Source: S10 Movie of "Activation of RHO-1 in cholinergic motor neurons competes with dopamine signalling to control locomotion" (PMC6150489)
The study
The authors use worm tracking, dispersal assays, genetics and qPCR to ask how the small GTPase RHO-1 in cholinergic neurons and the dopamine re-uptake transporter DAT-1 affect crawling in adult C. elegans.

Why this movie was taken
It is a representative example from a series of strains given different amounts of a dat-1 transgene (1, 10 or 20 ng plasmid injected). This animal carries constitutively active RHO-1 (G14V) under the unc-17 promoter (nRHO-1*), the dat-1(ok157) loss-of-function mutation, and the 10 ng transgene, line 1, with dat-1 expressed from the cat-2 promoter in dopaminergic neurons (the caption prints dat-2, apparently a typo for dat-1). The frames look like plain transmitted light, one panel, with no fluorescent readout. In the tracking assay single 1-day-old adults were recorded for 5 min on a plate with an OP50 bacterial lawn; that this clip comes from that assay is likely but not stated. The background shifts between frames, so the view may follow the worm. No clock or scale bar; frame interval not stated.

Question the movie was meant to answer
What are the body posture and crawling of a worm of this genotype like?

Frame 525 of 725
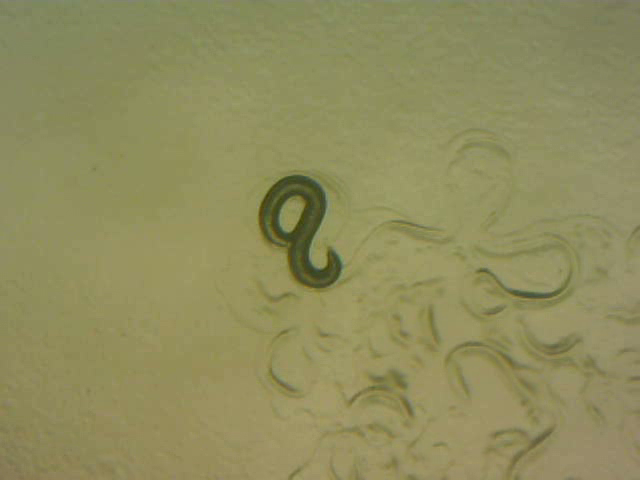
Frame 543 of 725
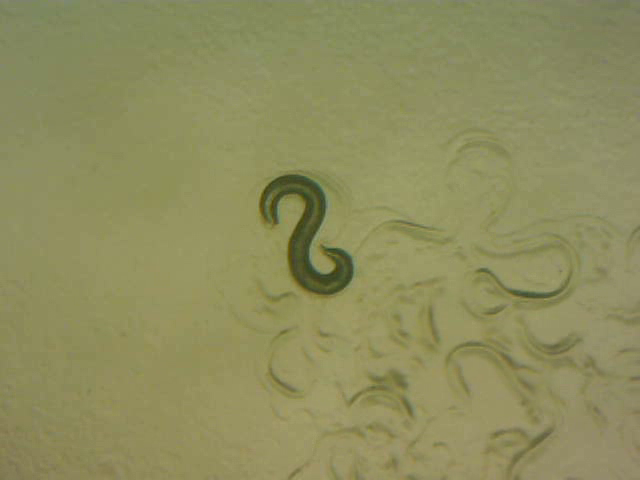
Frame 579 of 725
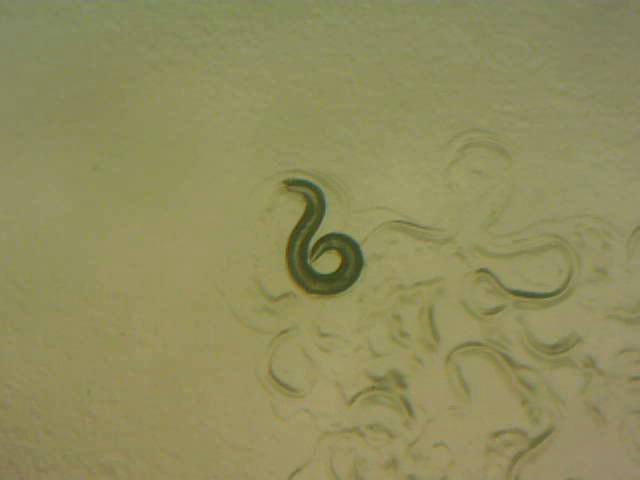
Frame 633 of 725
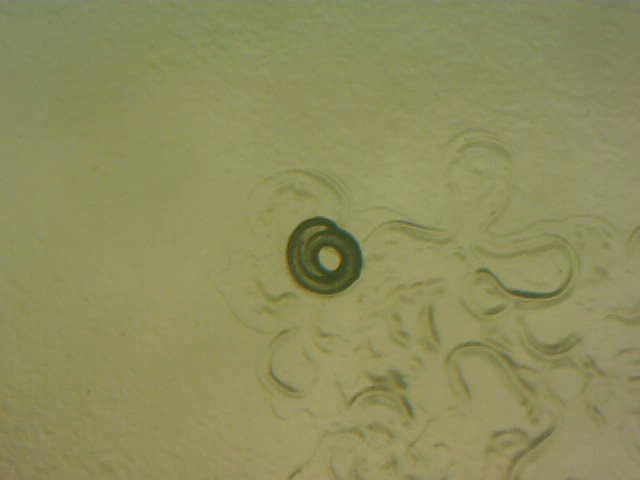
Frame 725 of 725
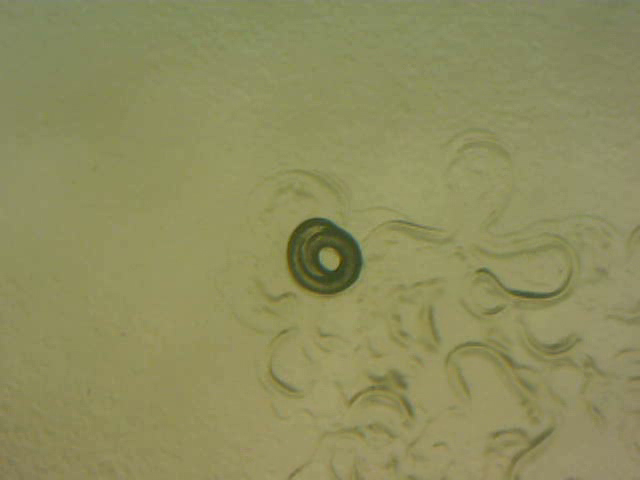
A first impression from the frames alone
Probable dorsal coil of more than one turn, opposite to the first spiral. Seen: traced from tail to head, the first spiral (145-187) and the final coil (600-725) curve in opposite senses. A small angular bump near mid-body lies on the outer face of the final coil and also on the outer face of the same-sense bend at about 352-381. If it is the vulva, the final coil is dorsal. The work cited in the notes describes spontaneous deep turns of normal worms as ventral. Inference: drive is excessive on both sides rather than through the usual ventral turning circuit.

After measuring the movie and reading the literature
Worm coils on both sides, once tail-first
In one clip, a worm with overactive nerve signalling curls head-first one way, then backs up and winds itself tail-first into a ring curling the opposite way, probably towards its back.

What could not be settled comes first. The vulva is not resolved, no circuit was manipulated, and there is no wild-type rate of coil side. The bump used as a landmark vanishes in the main movie when the bend reverses (10 frames), is nearly matched by a right-side peak after the crossing, and cannot be picked out in the closed ring.

The geometry the first reader described is there. Followed from tail to head, the first spiral winds counter-clockwise and the final ring clockwise. The two are made differently. In the first the worm advances: its blunt head winds inward and the tail follows along its track. From about frame 381 it backs up. Its whip-like tail closes a loop, slides past the head at 475-511 and curls into a new ring; the head is drawn in last and lies outside. The ring, about one and a half turns by eye, is then held almost still.

A small projection lies 46-47% of the way from the tail, left of travel, before the first spiral, between the coils and, weakly, after the crossing. Similar one-sided peaks occur in S3, S5 and S11; in S3 the peak persists when the body is nearly straight. I infer a vulva and a dorsal final ring, at about 70%.

Coils of opposite sense in one animal occur in 3 of the 4 coiling animals viewed: main, S2 and S5, but not S11. In S5 both are head-led. None appeared in sampled frames of one wild-type and one dat-1 double-mutant animal. Only the main movie clearly shows a tail-led ring.

The simplest account is that active RHO-1 deepens both halves of the ordinary body wave, so either side can close. That is inference. The paper reports deep bends along the whole body and shows coiled animals, but its curvature plots carry no side. The nearest opened paper finds that wild-type omega and delta turns are both ventrally biased. What is left as new is a small description: opposite-sense coils in these mutants, one tail-first. The reader's further claim, that the ventral turning circuit is bypassed, is untested; a coil made in reverse is not the counterpart of an omega turn. Many animals with the vulva resolved, scored for head-led coils, would be the proper test.

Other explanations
1) Bump is a convex-side bending artefact, not the vulva (0.2). For: every strong detection coincides with a clockwise bend, and it fails in the 10 counter-clockwise frames. Against: fixed 46-47% body position while the body slides through bends; in S3 it stays left when nearly straight (46%, 0.18, right 0.05, n=27). If true, the senses stay opposite but dorsal and ventral cannot be assigned. 
2) Roll at the crossing (475-525), making both coils the same side (0.1). For: head and tail overlap, and the post-crossing block is weak (left 0.25, right 0.23). Against: best left peak is at 46% before and after. 
3) Head and tail confused (0.03). Tip shape and continuous tracking oppose it. 
4) A specific dorsal-coiling drive (0.07). Not needed: loops on the other side are also closed (145-193, 415-475, by eye). 
5) Normal spontaneous turning (0.1). Wild-type large spontaneous coils are ventrally biased and none were seen in the sampled S1 frames, but one worm gives no rate.

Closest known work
PMC5030097 (passages opened), nearest known: in wild type, omega and delta turns are both large VENTRALLY biased coils; delta turns reorient dorsally by over-turning through the ventral side. Same: self-overlapping coils scored by side. Differs: wild type and a head-curvature pulse; here a mutant, with a tail-led ring on the opposite side from its own first spiral. Left as new: opposite-sense coils in 3 of 4 coiling nRHO-1* animals, one ring tail-led. PMC6150489 (source, opened): same movies and whole-body deep curvature; no side. PMC3046162 (searched inside): earlier nRHO-1(G14V) animals are loopy; no coil side in passages returned. PMC4595081 and PMC6062986 (search result only, not opened): posture detection in severe coilers; tyramine and deep bending in omega turns.

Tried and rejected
Curvature and radial residual for the bump in the closed ring: several equal peaks, not usable. Bump side in S2 and wild type: peaks on both sides near 57-63%, near the search edge, track contamination; no conclusion, so no side is assigned in S2. Bump side by bend sign: S3 gave no counter-clockwise frames; the main movie gave 10, where the left peak is lost; the run stopped before S5. S5 early frames: left peak, but per-frame positions spread 44.5-59%. S5 frames 411-449, opposite bend (+53): left peak 0.22 at 49.5%, right 0.08, with a drifting tail label; not relied on. Literature searches for dorsal coiling in loopy mutants found no matching report, but match titles and abstracts only.

